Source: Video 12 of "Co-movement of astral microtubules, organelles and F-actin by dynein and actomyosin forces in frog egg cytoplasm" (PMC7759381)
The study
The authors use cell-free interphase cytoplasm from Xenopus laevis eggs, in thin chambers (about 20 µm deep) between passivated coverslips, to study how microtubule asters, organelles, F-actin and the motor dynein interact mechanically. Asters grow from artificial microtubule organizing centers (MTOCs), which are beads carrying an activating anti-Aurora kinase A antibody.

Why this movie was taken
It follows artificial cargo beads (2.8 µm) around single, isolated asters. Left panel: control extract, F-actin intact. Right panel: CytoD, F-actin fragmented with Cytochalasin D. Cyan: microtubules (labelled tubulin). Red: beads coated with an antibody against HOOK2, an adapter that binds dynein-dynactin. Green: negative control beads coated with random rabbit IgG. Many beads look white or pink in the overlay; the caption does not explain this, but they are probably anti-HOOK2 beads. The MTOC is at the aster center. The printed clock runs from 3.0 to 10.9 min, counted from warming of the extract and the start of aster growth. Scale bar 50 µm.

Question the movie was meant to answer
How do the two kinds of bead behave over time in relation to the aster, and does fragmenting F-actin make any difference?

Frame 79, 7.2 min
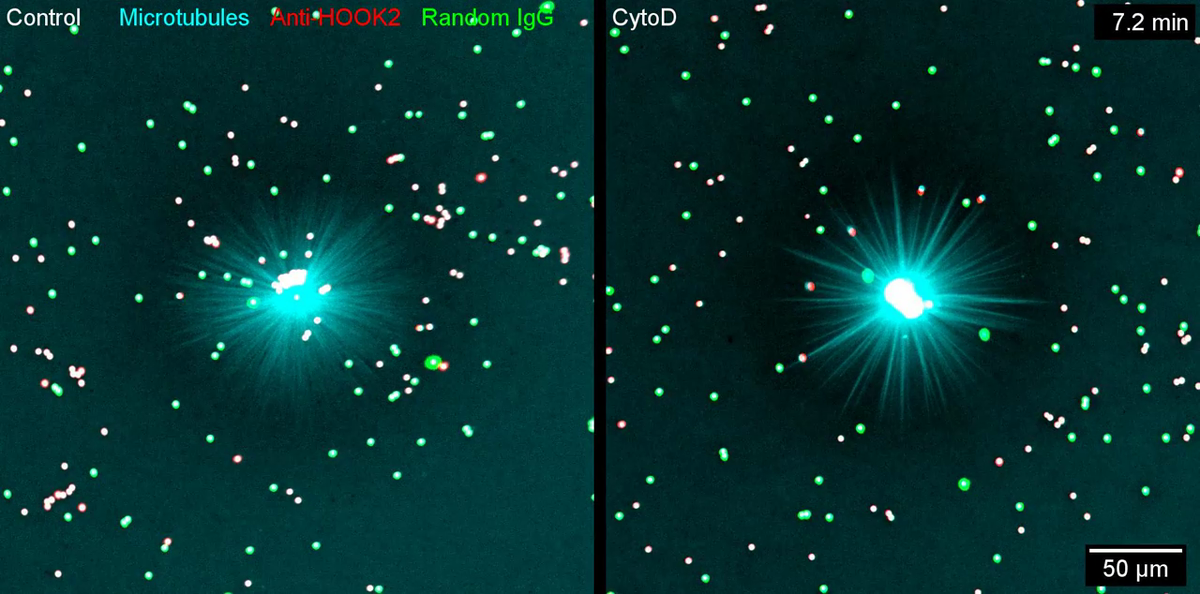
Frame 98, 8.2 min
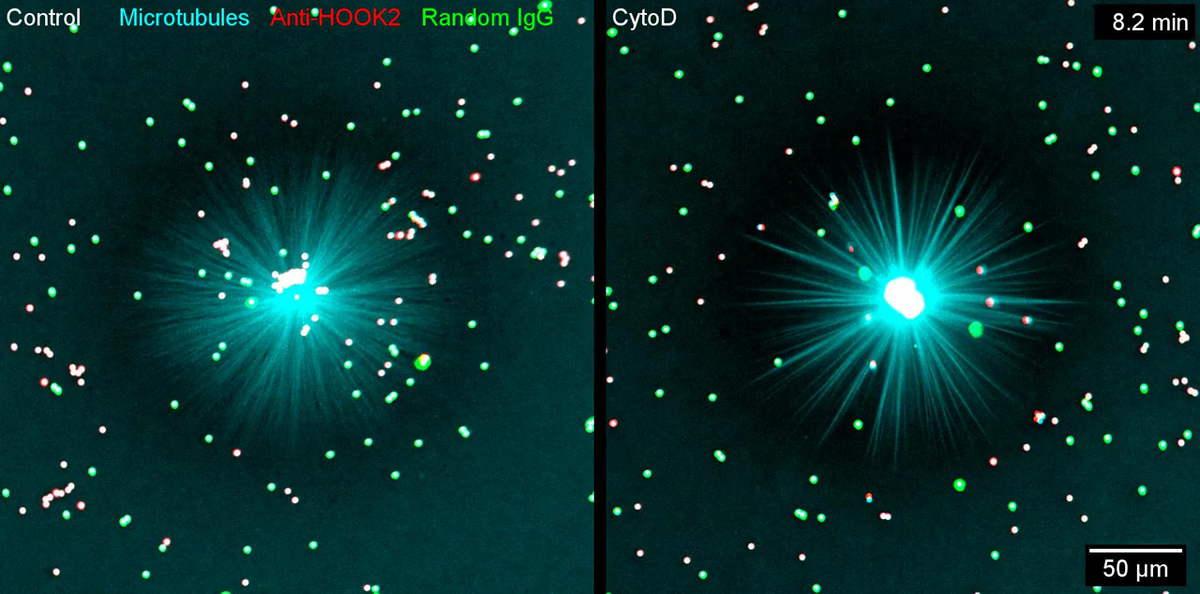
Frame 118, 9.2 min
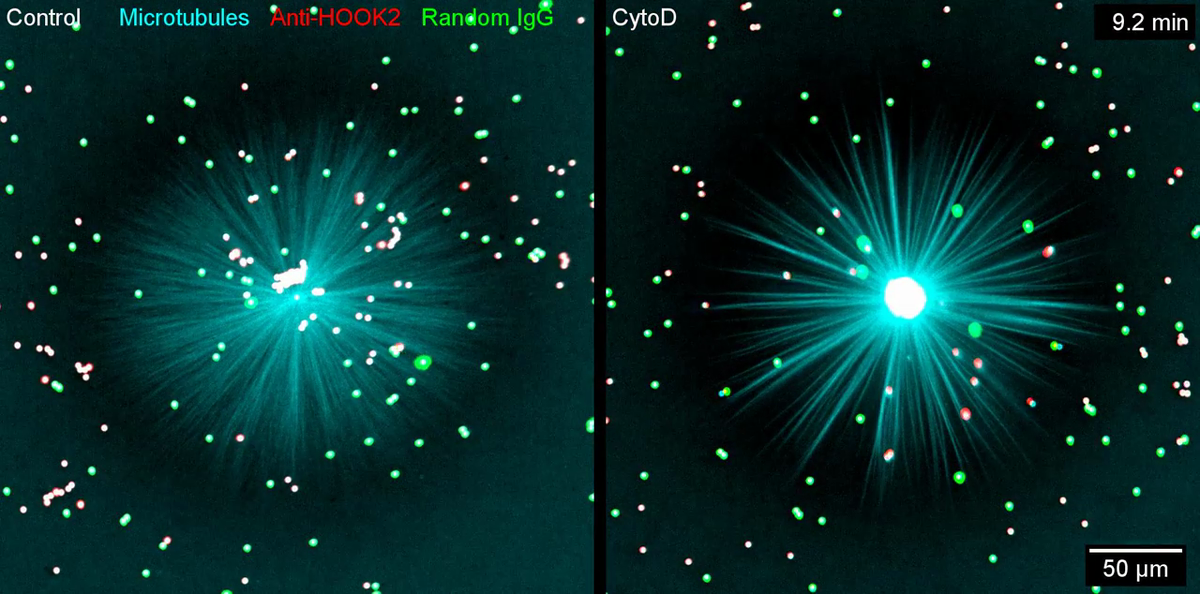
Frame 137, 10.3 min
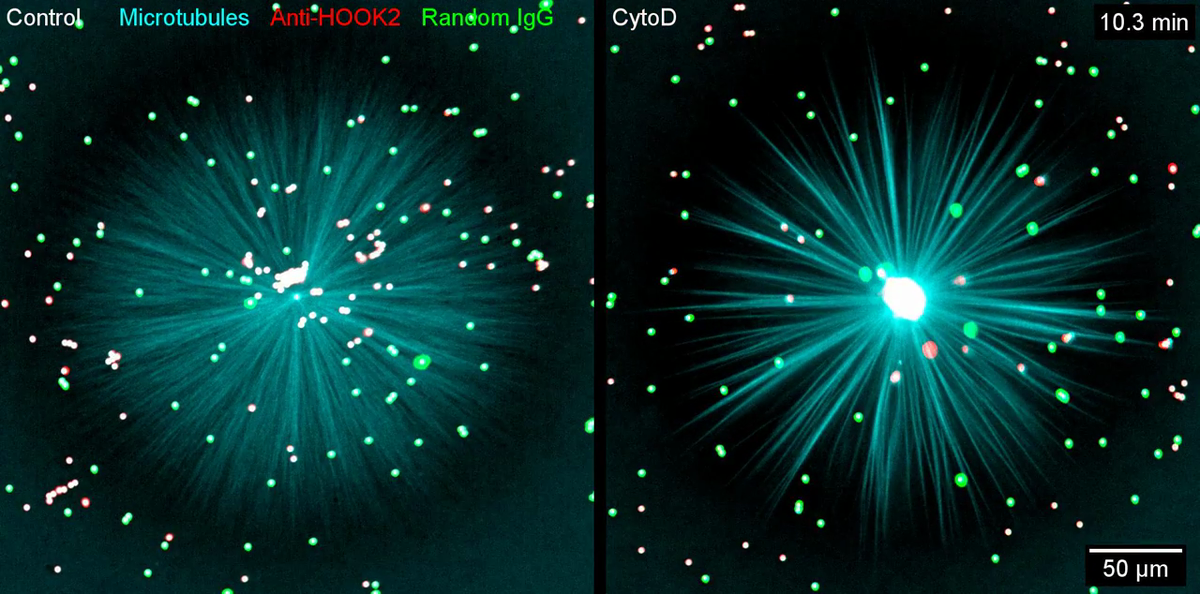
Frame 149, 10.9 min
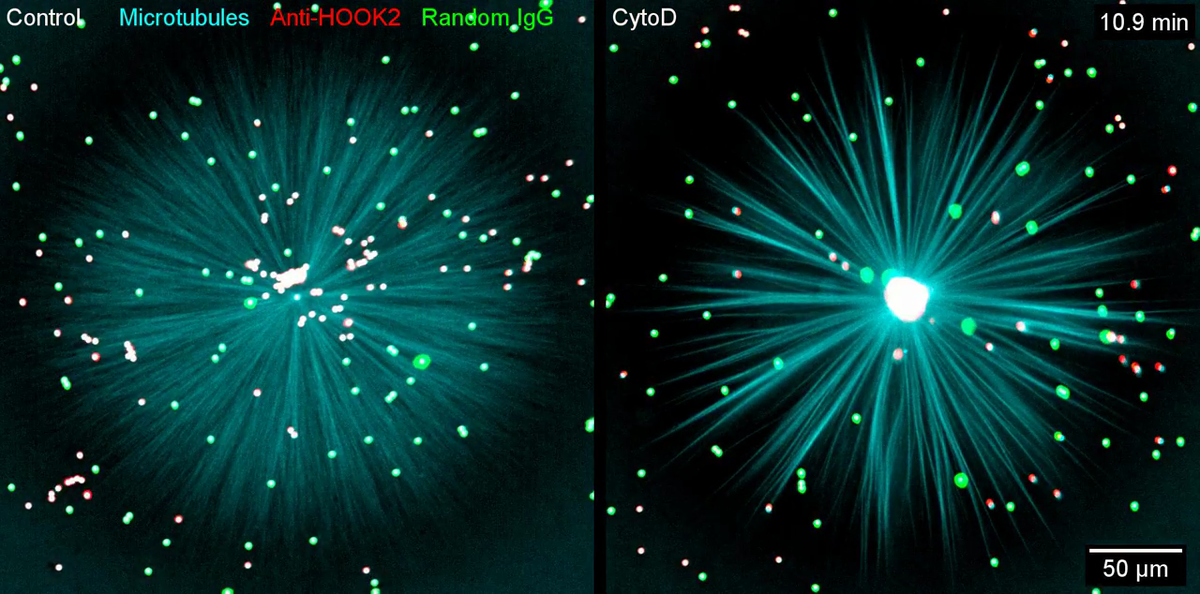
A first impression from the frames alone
Microtubules form coarse, separated rays without F-actin but a fine, even array with it. Seen: from about 6-7 min the CytoD aster has thick spokes with dark gaps, whereas the control aster is finely textured and nearly continuous at similar radius. Inference: F-actin may hold neighboring microtubules apart and its loss may let them bundle or coalesce. This would also change the tracks used by cargo, so speed differences need not come only from drag on the bead.

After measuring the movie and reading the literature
Without actin filaments, microtubule asters look streakier
In the one aster of this movie grown with actin filaments broken up, microtubule signal is gathered into brighter rays with darker gaps than in the one control aster; the authors already describe microtubules as appearing "more bundled" in this condition.

An aster is a radial array of microtubules growing from a center. This movie has one aster in extract with actin filaments and one with them fragmented by Cytochalasin D. First, the limits: single microtubules, matched replicates and a second actin drug cannot be tested here, and the relation between tracks and bead speed was not measured.

The higher contrast is real in this pair. After masking beads, I read tubulin signal on circles about each center. At 45 um in frame 118 the means are similar (100 control, 91 CytoD) while the angular standard deviation doubles, 11.4 to 24.1. It is higher in CytoD at every radius tested inside the aster from frame 79, by 1.4-2.8 times, and at matched fractions of aster radius. It begins by about 5 min. Starting backgrounds match, but late dark pixels clip in CytoD. Beads are equally sharp, and blurring CytoD did not reproduce control texture.

Two parts of the description are narrower than written. Gaps, after background subtraction, are darker only in the outer half; near the center they are as bright or brighter in CytoD. And rays are not wider here, though the spacing test is weak.

Other movies agree in direction with uneven strength: Video 11 (CytoD) is clearly streakier than Video 9 (actin intact), Video 10 (CytoD) overlaps it. Correlation widths are larger in both CytoD movies, against my no-scale-change result here. Actin-intact Video 2 also has some spiky rays. Batches and magnifications differ.

Clustering of microtubules is the simplest reading, about 60%. Overlap of more layers in the control, and aster variation, remain possible. Slow coalescence is not what the time course shows: rays are there as the front arrives and their number has no large fall, though it dips from 50 to 46 at 60 um. Their angular stability is only slightly above control. Faint streaks persist with dynein inhibited in Figure 6C, one EB1 panel. Whether actin acts as spacer, through stiffness or through coarse ER is untested.

The paper states the observation: with F-actin fragmented, 'MTs appeared more bundled'. In what I read it does not quantify or explain it, and its bead section does not mention it. Figures 6, 7, 7 supplement 1 and 8 display it. In fly oocytes an actin mesh goes with absence of microtubule bundles, through kinesin-driven flow.

Verdict: real in this pair, uneven across movies, already reported.

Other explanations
(1) Display clipping or black level: adds to late edge gaps and to raw valleys, but interior SD differs when only about 1% is clipped and backgrounds began matched. 5% as sole cause.
(2) Depth: the control may overlap more microtubule layers in the ~20 um chamber. In-plane blur is disfavored; overlap is untested. Against a simple version: the paper finds actin-intact networks densest near the midplane. 15%.
(3) Aster or batch variation, including fewer microtubules at the CytoD edge: favored by one aster per panel, weak Video 10, spiky rays in actin-intact Video 2, and lower outer mean; against it, inner means are similar and Video 11 agrees. 15%.
(4) Dynein-driven organelle convergence or coarse ER combing microtubules: Figure 6C (CytoD plus p150-CC1), with ER not moving, still shows faint EB1 streaks, which speaks against a need for transport in one panel; but ER is still coarse there, so obstacles remain possible. 5% as sole cause.

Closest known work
PMC7759381 (opened, the source) is nearest: same system, drug and statement, qualitative. What is left as new: only the measurement (contrast rather than ray width in this movie, and presence of rays from front arrival). PMC13640693 (opened at cytochalasin/latrunculin/bundling passages): actin-intact v CytoD or LatB Xenopus extract, loss of partitioning and fluidised cytoplasm; those passages do not describe aster bundling. PMC2034408 (opened at passages): in fly oocytes an actin mesh correlates with absence of cortical microtubule bundles, and Latrunculin A induces cortical arrays; there the effect is indirect, through kinesin-driven flow. PMC5207775 (abstract opening only): aster growth model.

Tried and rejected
Larger ray width or spacing: not found in this movie, although half-widths are larger in Video 11 (1.8-3.8 um) and Video 10 (2.4-3.4 um, 1.45 um pixels) than in Video 9 (1.5-2.4 um), so a scale change elsewhere is not excluded. A check did not mask debris, which affects some Video 10 values (skew above 2). Late coalescence: no large fall in count. Defocus: disfavored. Video 3: no microtubule channel. Automatic control center in frames 137-149 was displaced by beads in a check and fixed by hand; the frame 149 control SDs quoted come from a check. Bead speed against local tubulin was not measured. Searches: checks.

